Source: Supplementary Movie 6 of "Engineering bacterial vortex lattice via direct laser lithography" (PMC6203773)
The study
The authors place a dense suspension of swimming Bacillus subtilis (strain 1085, about 10^10 cells per cm3) in a hanging drop exposed to air, pierced by 3D-printed arrays of thin vertical pillars, and test how the arrangement of pillars affects collective swimming.

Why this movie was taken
Most experiments use square lattices; this one uses hexagonal (honeycomb) lattices to examine the role of lattice geometry. It is transmitted-light imaging at x10, with no fluorescent marker; the grey grainy texture is the bacterial suspension. Two arrays are side by side, with pillar-free suspension around them. Lattice constants are 40 and 45 µm; from the spacing, the left array is probably 40 µm and the right 45 µm. The regularly placed bright spots with dark surrounds are the pillars. Other dark objects are not identified by the paper. The movie plays at real-time speed, showing every second recorded frame, at reduced resolution. There is no printed clock or scale bar.

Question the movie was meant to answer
How do the bacteria move within the honeycomb arrays and in the open areas, and how does movement in neighbouring cells of the array compare?

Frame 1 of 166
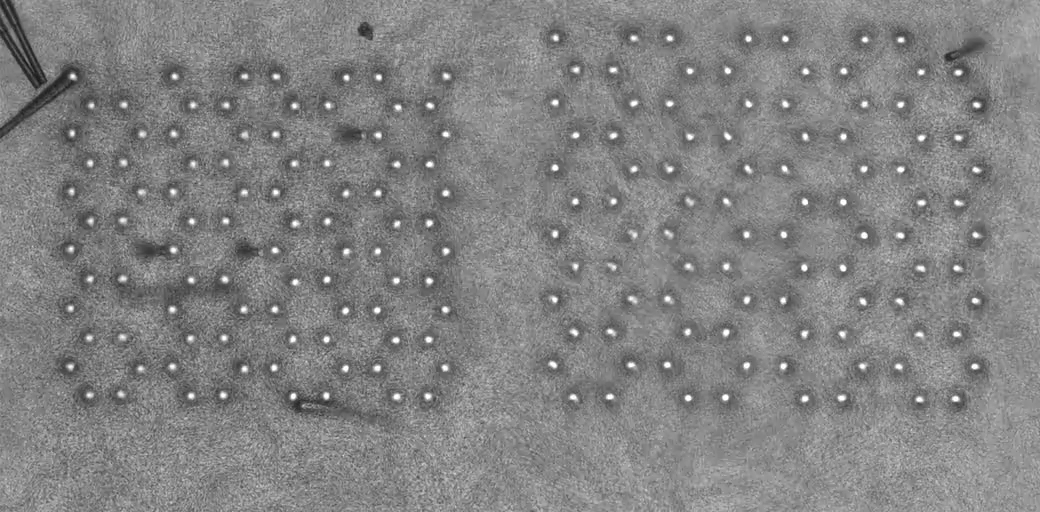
The system is a crowd of *Bacillus subtilis*, rod-shaped bacteria a few micrometres long, each driven by a bundle of rotating flagella. Each cell pushes fluid out behind and ahead and draws it in from the sides. At about 10^10 cells per cm3, these flows and direct collisions align neighbours. In other dense suspensions, this produces swirling jets and short-lived vortices tens of micrometres across. Swimming needs energy, and the air-exposed drop probably helps supply oxygen for respiration.

The pillars divide the suspension into hexagonal compartments that remain open to one another, at a spacing near the swarm's natural vortex size. The experiment asks whether they stabilise rotation, and whether neighbouring compartments turn the same or opposite ways. Three compartments meet at each interior pillar, so they cannot all rotate opposite to one another; a square lattice has no such conflict.

At this moment the bacteria fill both arrays and the surrounding fluid, their fine grain continuing between pillars without obvious cell-free zones. Several sites in the left array lack a normal pillar, some beside dark smudges, so compartments there may be less separated. One still frame cannot reveal swimming direction or rotation, so the collective state remains undetermined.

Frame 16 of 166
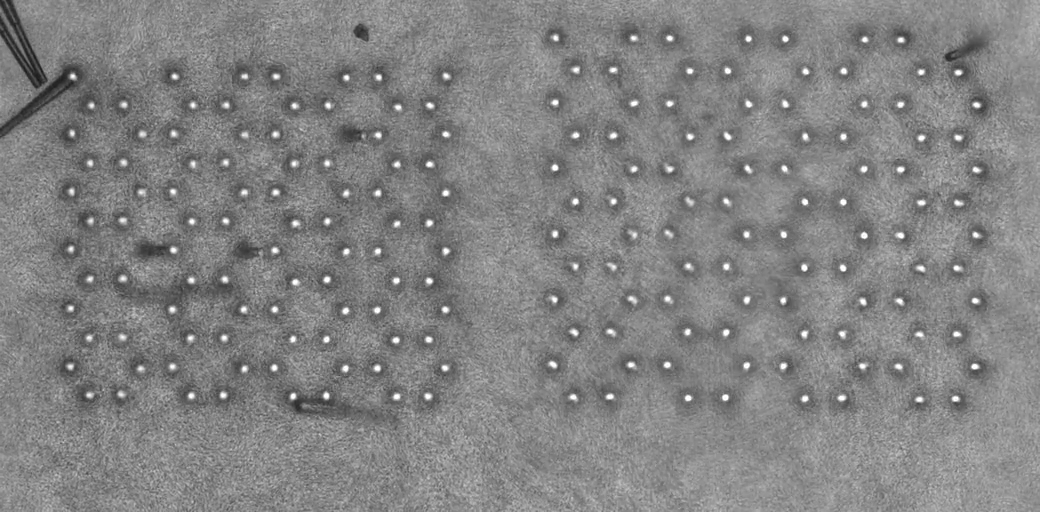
The bacteria are swimming collectively in two different regimes. In the open suspension their shared flow forms jets that bend around vortices, including a counterclockwise vortex just below the left array's corner nearest the right array. Between the pillars the grain also moves, but only about a third as fast as in the open fluid below the arrays. Pillars probably act as friction, because fluid must stop at each surface, and that drains momentum the rods share.

Inside, the rods do circulate. About two-thirds of the compartments show a clear sense of rotation, divided evenly between clockwise and counterclockwise. Adjoining compartments turn together about as often as oppositely, so no lattice-wide pattern of rotation is present. The fine grain is replaced within a few frames mainly because the flow carries it away; the flow itself changes more slowly.

Above the left array, a dark free body of about 10 µm shifts only some 5 µm, away from the right array, probably carried by the bacterial flow around it.

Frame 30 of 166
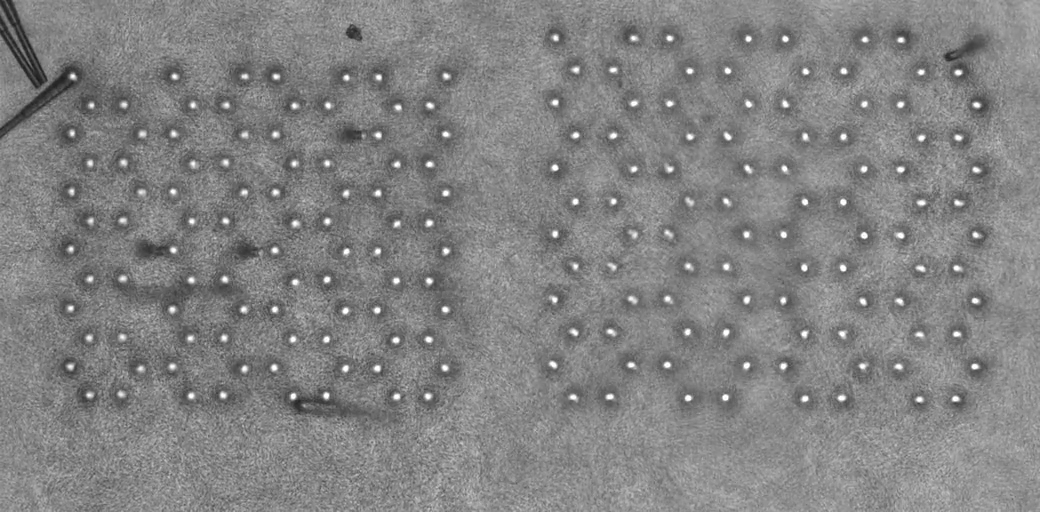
The bacteria keep the same turbulent state, and their flow pattern outlasts their texture. The grain is replaced within a few frames, yet the counterclockwise vortex at the left array's lower corner and another in the channel between the arrays persist through the interval. The rods are therefore streaming through longer-lived vortices, not losing and rebuilding order every few frames.

In the honeycomb, two-thirds of compartments still rotate, in both senses. On the right array's side facing the left array, at mid-height, three mutually adjoining compartments show the geometric conflict: two turn counterclockwise and the third has just turned clockwise. The two that share a sense cannot mesh smoothly at their common opening, as oppositely turning neighbours could.

The free body drifts farther from the right array, by about an eighth of a compartment width. The bacterial flow close to it runs the same way, so local swimming probably carries it; a uniform background current is not needed.

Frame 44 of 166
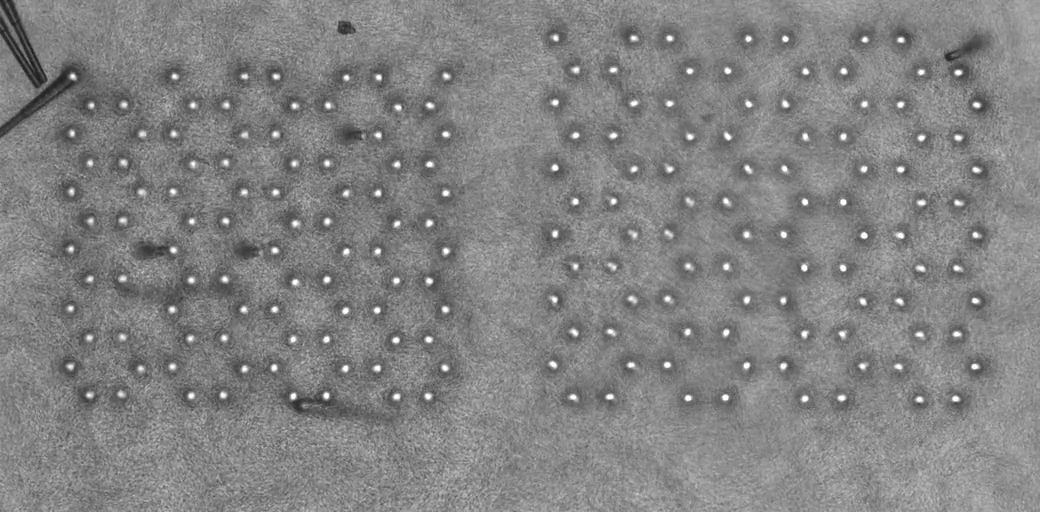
The bacteria sustain vortices in the open fluid and slower, mixed rotation between the pillars. The counterclockwise vortices at the left array's lower corner and in the channel between the arrays continue. Fine streaks beside the left array probably mark rods lying side-on along the jets around such vortices; coarser speckle may be tilted rods or another depth.

Most compartments keep their sense of rotation, but one near that lower corner changes from counterclockwise to clockwise. Across each array, neighbours still turn together about as often as oppositely. The pillars therefore let individual compartments hold a rotation without imposing an order across the lattice.

The free body moves on away from the right array and now outward from the left array, while its pointed end swings counterclockwise by roughly a quarter of a right angle. The flow around it also turns counterclockwise, so the bacteria probably both carry and rotate it.

The dark smudges at missing-pillar sites stay in place while the rods stream past, so they are probably attached material or fallen pillars.

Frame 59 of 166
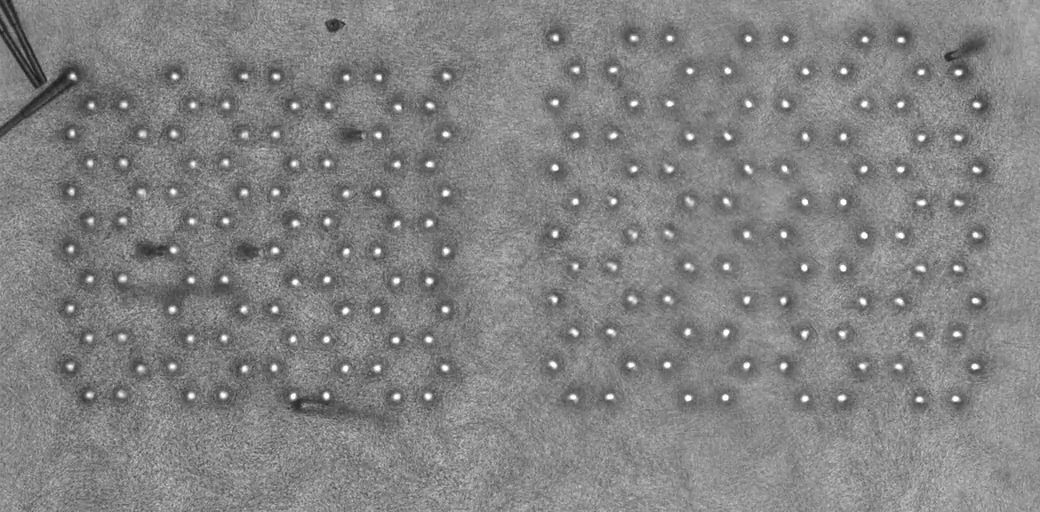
The bacteria stream around the same counterclockwise vortex below the left array's corner nearest the right array, and their alignment there now shows as fine, curved streaks in place of coarse speckle. Rods probably lie along the fast, bent flow at its edge. The vortex has lasted since the first frames, so the changing streaks reflect new rods being carried round it more than a jet breaking up. A clockwise vortex also lies below the right array, giving the open fluid counter-rotating partners.

Inside, compartments continue to rotate in both senses. Near the middle of the right array's side facing the left array, one compartment is losing its counterclockwise rotation, reversing through zero late in the interval, while two adjoining it hold opposite senses. It cannot oppose both of those neighbours, which may make it easy to flip.

The free body travels almost a fifth of a compartment width farther from the right array, and its pointed end swings counterclockwise by about 30 degrees, as does the surrounding flow.

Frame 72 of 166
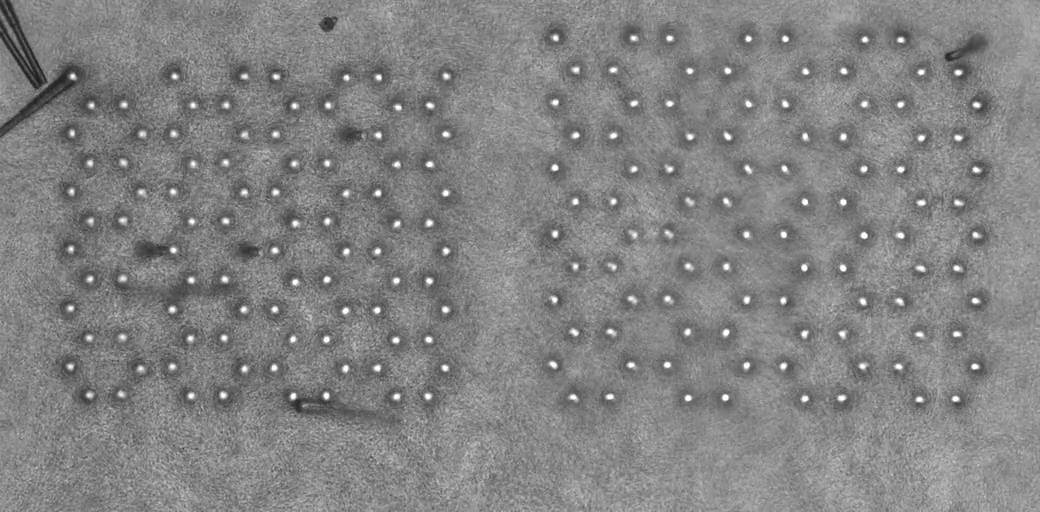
The bacteria keep the open suspension organised in vortices and jets. At the left array's corner nearest the right array, the bent bands are redrawn but still follow the edge of the counterclockwise vortex seen from the start. Individual streaks are short-lived while the flow that shapes them lasts for tens of frames, even with no pillars to hold it.

Inside, flow stays coherent over a shorter distance, about half that outside, and no band crosses several compartments. The compartment on the right array's inner side that was reversing now turns clockwise. It shares that sense with one neighbour and opposes the other, so the trio still holds two alike and one opposite. Elsewhere, a compartment on the left array's facing edge strengthens its clockwise rotation.

The free body moves roughly a tenth of a compartment width farther, and its pointed end swings counterclockwise to aim outward, away from the left array. Bacterial flow beside it moves and turns in the same sense, so it needs no separate background current.

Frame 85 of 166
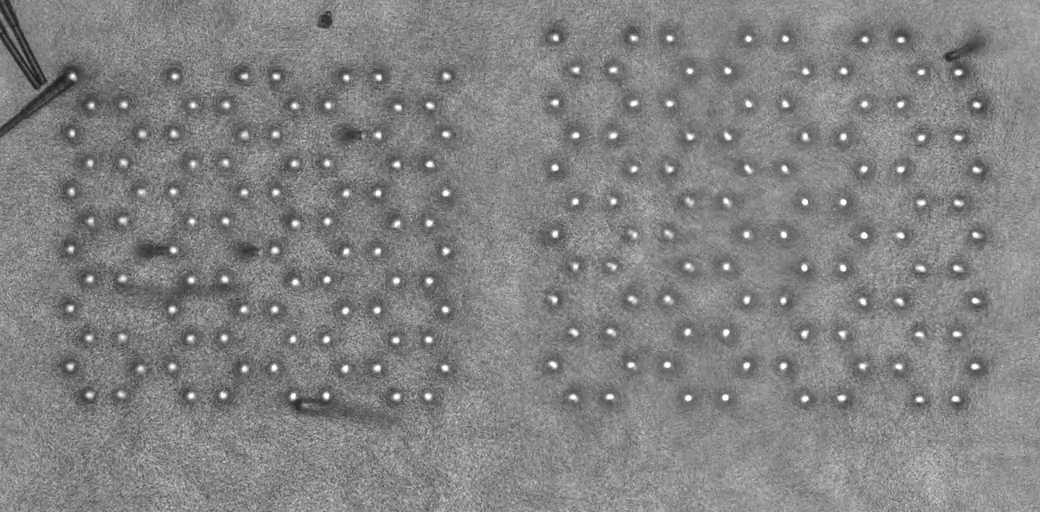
The bacteria maintain a strong, bending flow just below the right array while its texture changes from fine, slanted streaks to rounder speckle. The rods' speed there does not fall, so the fading streaks more likely mean that rods tilted or changed depth than that the collective motion broke down.

In the bottom-edge compartment of the right array just above this flow, the rods circulate counterclockwise, but ever more weakly as the interval ends. By contrast, a group of three in the lower outer part of the same array holds steady: two adjoining compartments turn clockwise and the third, touching both, turns counterclockwise, as they have since the first frame. Neighbours can thus share a sense for a long time, and can also oppose each other.

The free body slows, moving well under a tenth of a compartment width away from the right array while continuing outward. Its pointed end swings about 40 degrees counterclockwise, a clear sign of rotational bacterial flow around it.

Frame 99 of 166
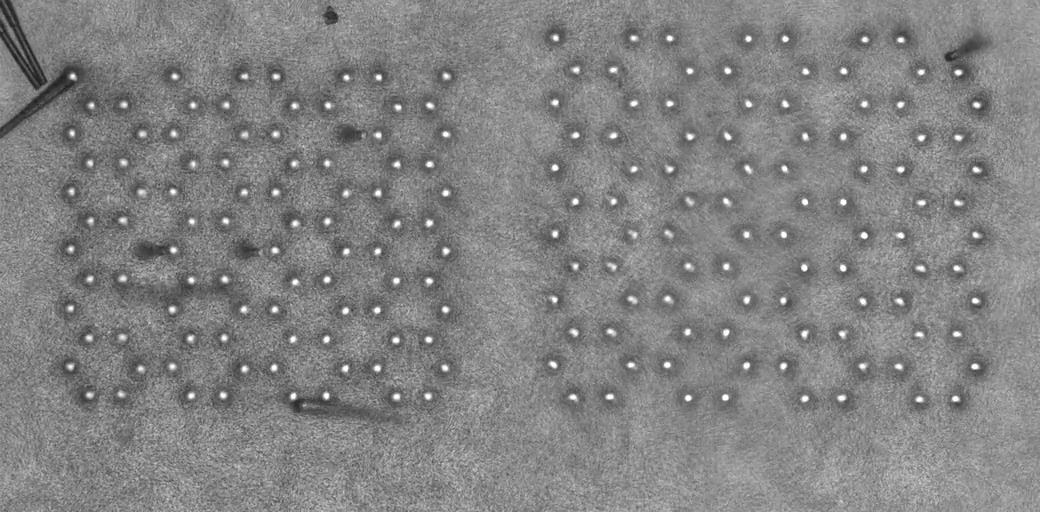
The bacteria reverse some of their local circulation, both inside and outside the lattice. In the bottom-edge compartment of the right array that had been turning counterclockwise, the rods pass through a stalled state early in the interval and then circulate clockwise. Its pillars stay put, so the reversal comes from the bacterial flow itself, perhaps pushed by the faster stream just outside.

Above the left array, the free body reverses its sideways motion and drifts back toward the right array by under a tenth of a compartment width, still edging outward. The bacterial flow beside it reverses too, and the body's pointed end continues to turn counterclockwise. A swarm-driven swirl explains this better than a steady current.

Near the left array's lower corner facing the right array, faint streaks suggest briefly aligned rods. The compartment at the corner is turning counterclockwise while the one above it loses its clockwise rotation. Across both arrays, neighbours still show no preferred relation.

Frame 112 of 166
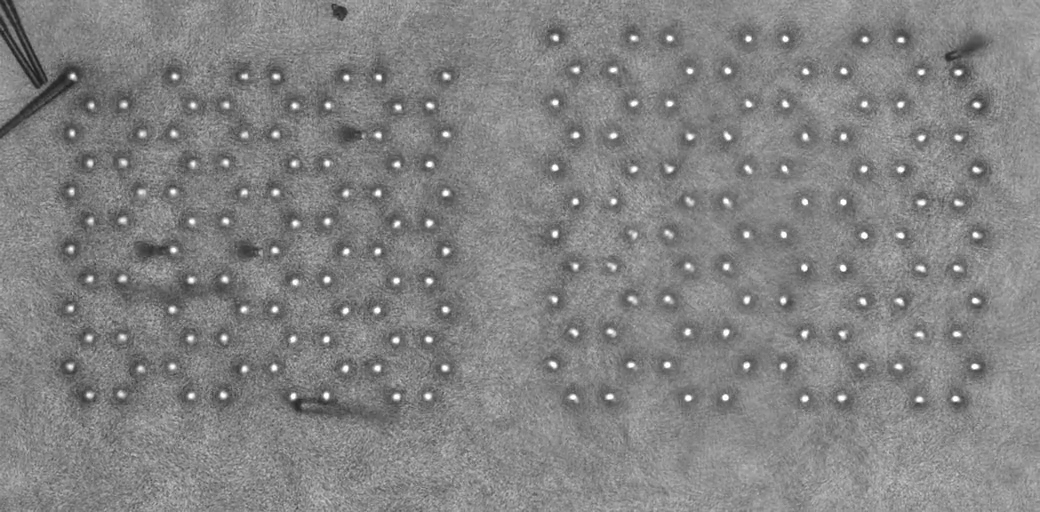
The bacteria now drive clear clockwise circulation in the bottom-edge compartment of the right array, where a rounded, lighter patch of grain also stands out. The brightness does not reveal the rotation, since other compartments are as light; the coherent motion of the grain does. The sense is opposite to the one held there before the recent reversal.

On the left array's edge facing the right array, low down, another compartment reverses the other way, from clockwise to counterclockwise. Reversals in separate compartments happen at different times, so each seems to follow its local flow, with no reversal sweeping through the lattice.

Along the right array's outer side, fine, curved streaks become clearer as the rods' speed there increases, which fits rods aligned along a strengthening, bent jet.

The free body keeps moving toward the right array, by about an eighth of a compartment width, and outward. Its pointed end turns roughly 35 degrees counterclockwise, in step with the surrounding bacterial flow.

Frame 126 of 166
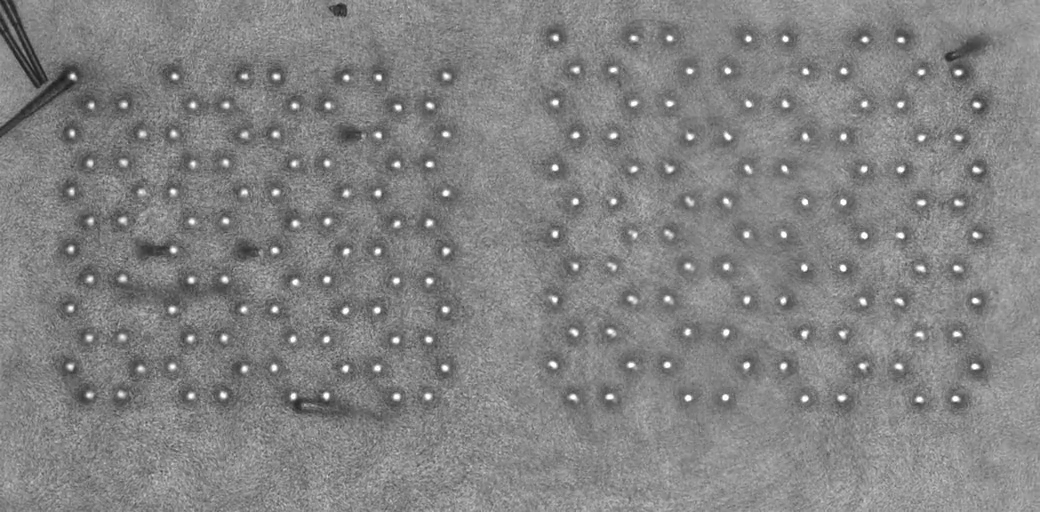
The bacteria hold their clockwise circulation in the right array's bottom-edge compartment, and it is now at its strongest, even as the lighter patch there loses its outline. The visible patch is therefore no guide to rotation; rods can circulate without a visible edge.

Other compartments are less settled. One among the left array's smudges gives up its long counterclockwise rotation and begins to turn clockwise, while the mid-height compartment on the left array's edge facing the right array weakens toward zero. About three-fifths of all compartments still rotate clearly, in both senses, and neighbours match about as often as they oppose.

Along the right array's outer side, rods stream faster, and below it the flow stays strong, which accounts for the bent bands being redrawn so often.

The free body first continues a little toward the right array, stalls and starts back, leaving almost no net sideways motion. Its pointed end still turns counterclockwise by about 35 degrees, so the local swirl continues while the flow carrying it reverses.

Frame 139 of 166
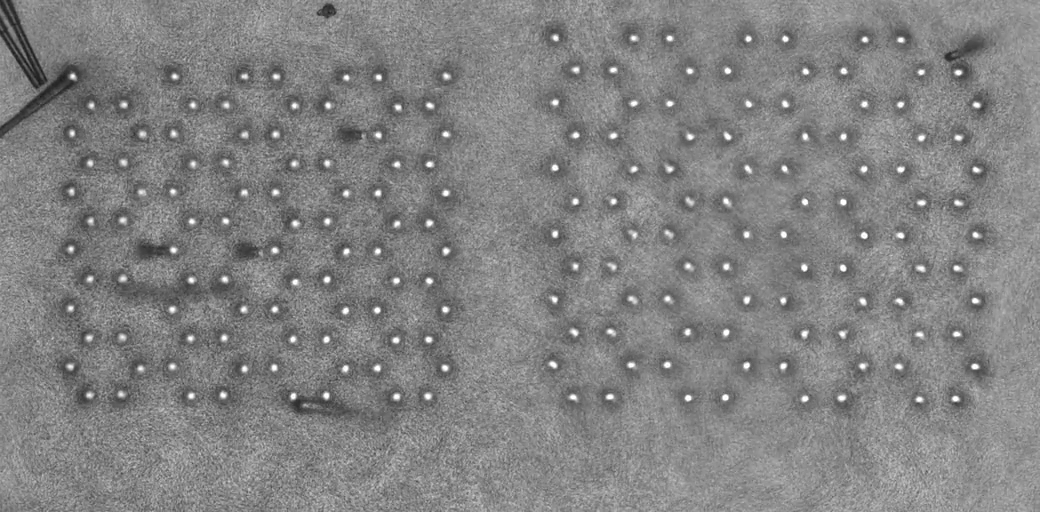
The bacteria carry the free body above the left array away from the right array again, its second sideways reversal. It starts slowly and speeds up throughout, covering about a fifth of a compartment width, and bacterial flow beside it accelerates the same way. Its outward creep stops, while its pointed end turns almost 30 degrees farther counterclockwise. A changing swarm-driven swirl accounts for both movements.

Below the left array, the rods form a row of vortices with alternating counterclockwise and clockwise turns, and the fine, bent streaks there lie along the jets between them. Open fluid can thus set up opposite neighbours, though only in a loose row.

In the adjoining compartments, no such alternation spreads across the honeycomb. On the left array's edge facing the right array, the mid-height compartment that had been stalling now turns clockwise, while on the right array's inner side one compartment's clockwise rotation is fading out. Compartments therefore change sense one by one.

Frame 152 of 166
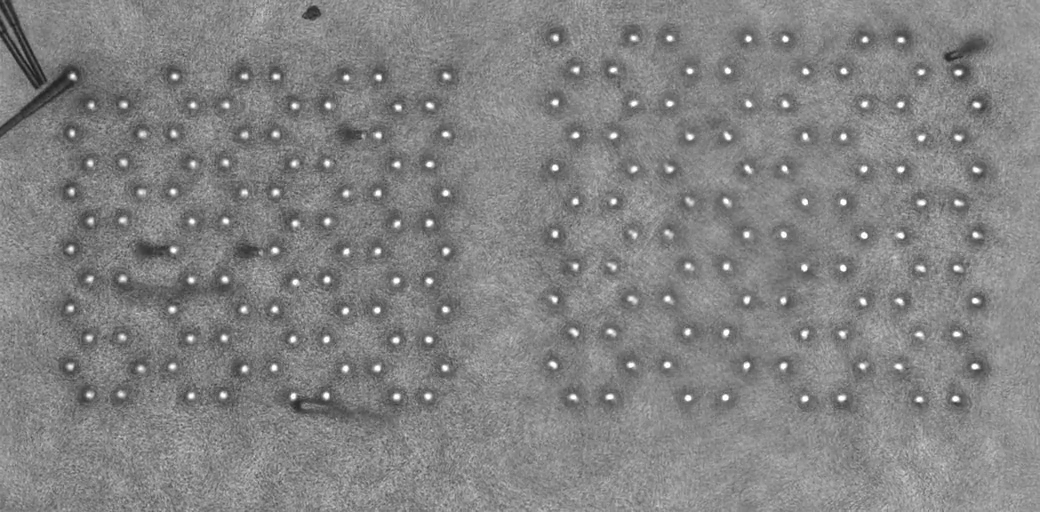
The bacteria drive the free body above the left array at its fastest so far, carrying it about a quarter of a compartment width away from the right array and slightly inward. The flow beside it is equally strong in that direction. Its pointed end now turns only about ten degrees, far less than before, and the surrounding flow has also lost most of its rotation. The body is thus being swept along by a nearly straight stream, with little left of the swirl that turned it.

Below the left array, the row of opposing vortices continues, and coarse speckle becomes finer, probably as rods turn side-on or change depth.

Inside the lattice, about two-thirds of the compartments rotate clearly, still in both senses. The compartment on the right array's inner side that had been losing its clockwise rotation now turns counterclockwise, back to the sense it had at the start. Clockwise rotation also weakens in the bottom-edge compartment. No shared sense or alternating pattern emerges among neighbours.

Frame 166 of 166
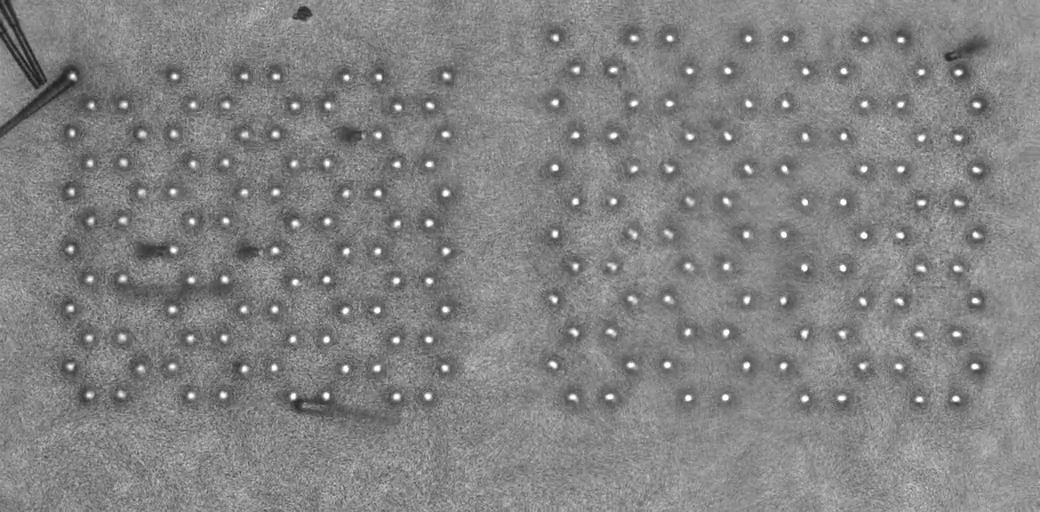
The bacteria end the movie swimming as vigorously as they began, in the same two regimes. Open fluid below the arrays still carries vortices and bent jets, and flow between pillars remains about a third as fast. The rods show no crowding or clearing.

Inside, about three-fifths of the compartments rotate clearly, now with more counterclockwise than clockwise. The bottom-edge compartment of the right array keeps only weak clockwise rotation. The trio in that array's lower outer part ends as it started, two clockwise and one counterclockwise, and the trio on its inner side is again two counterclockwise and one clockwise. Neither array has settled into neighbours that all agree or mostly oppose. Since three mutual neighbours cannot all oppose one another, that conflict probably contributes, though pillar spacing could also matter.

The free body moves another seventh of a compartment width away from the right array, slowing and hardly turning, as the bacterial flow beside it also weakens and loses its rotation.

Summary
*Bacillus subtilis* rods swim by rotating flagellar bundles. In a dense suspension their pushing flows and collisions align neighbours and then destabilise that alignment, giving vortices typically 40 to 50 µm across (PMC11929451). Pillars of suitable spacing can hold such vortices in place.

Times here are frame numbers, because there is no clock. From frame 1 to 166 the rods swam without slowing, crowding or clearing. In open fluid they formed jets and vortices; a counterclockwise vortex below the left array's corner nearest the right array lasted from frame 1 to about 80 or longer. Grain was replaced within a few frames, but the flow pattern took roughly 20 frames or more to lose half its correlation. Between pillars, flow was about a third as fast as in the open fluid below the arrays and coherent over about half the distance.

A free body above the left array drifted away from the right array until about 85, returned, stalled by 126, then moved away again. It also turned counterclockwise through about 260 degrees, nearly all before 139. The bacterial flow around it moved and turned in step.

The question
The movie answers this, provided grain motion is followed between consecutive frames. In open areas the bacteria form fast, unsteady vortices and jets. Inside the honeycomb they move more slowly, and about two-thirds of compartments rotate clearly at any time, in both senses. Some hold one sense throughout (about a quarter of them); others reverse, such as a bottom-edge compartment of the right array (to clockwise at 87) and one on the left array's facing edge (to counterclockwise near 106).

Neighbouring compartments turn oppositely in about half of cases: 51% in the left array and 54% in the right, close to chance. The right array leans slightly toward opposite turning, but not reliably. There is no lattice-wide order. The same measurement on the paper's square-lattice movie finds 92% opposite neighbours at 70 µm spacing, so the method would have detected such order here.

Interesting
1. Three adjoining compartments cannot all counter-rotate. One trio in the right array's lower outer part kept two clockwise and one counterclockwise throughout; in another, on its inner side, the compartment between opposing neighbours flipped twice (58 and 139). This fits geometric frustration. The cause is uncertain, because the two honeycombs also differ from the square lattices in compartment size and pillar number. Honeycombs of several spacings, with enough recording time for many reversals, would test it.

2. Rotation is only slightly stronger about compartment centres than about the pillars, though it persists longer in compartments. The honeycomb may therefore bias vortex positions without locking one vortex per compartment. My confidence is moderate, since halos and depth could affect the grain. Tracer beads at a known depth would check it.

3. The free body's path and rotation follow the local bacterial flow, so swimming probably drives both, with no steady background current required. A drop-wide current could still add to it. Tracking beads before and after stopping motility would separate these.

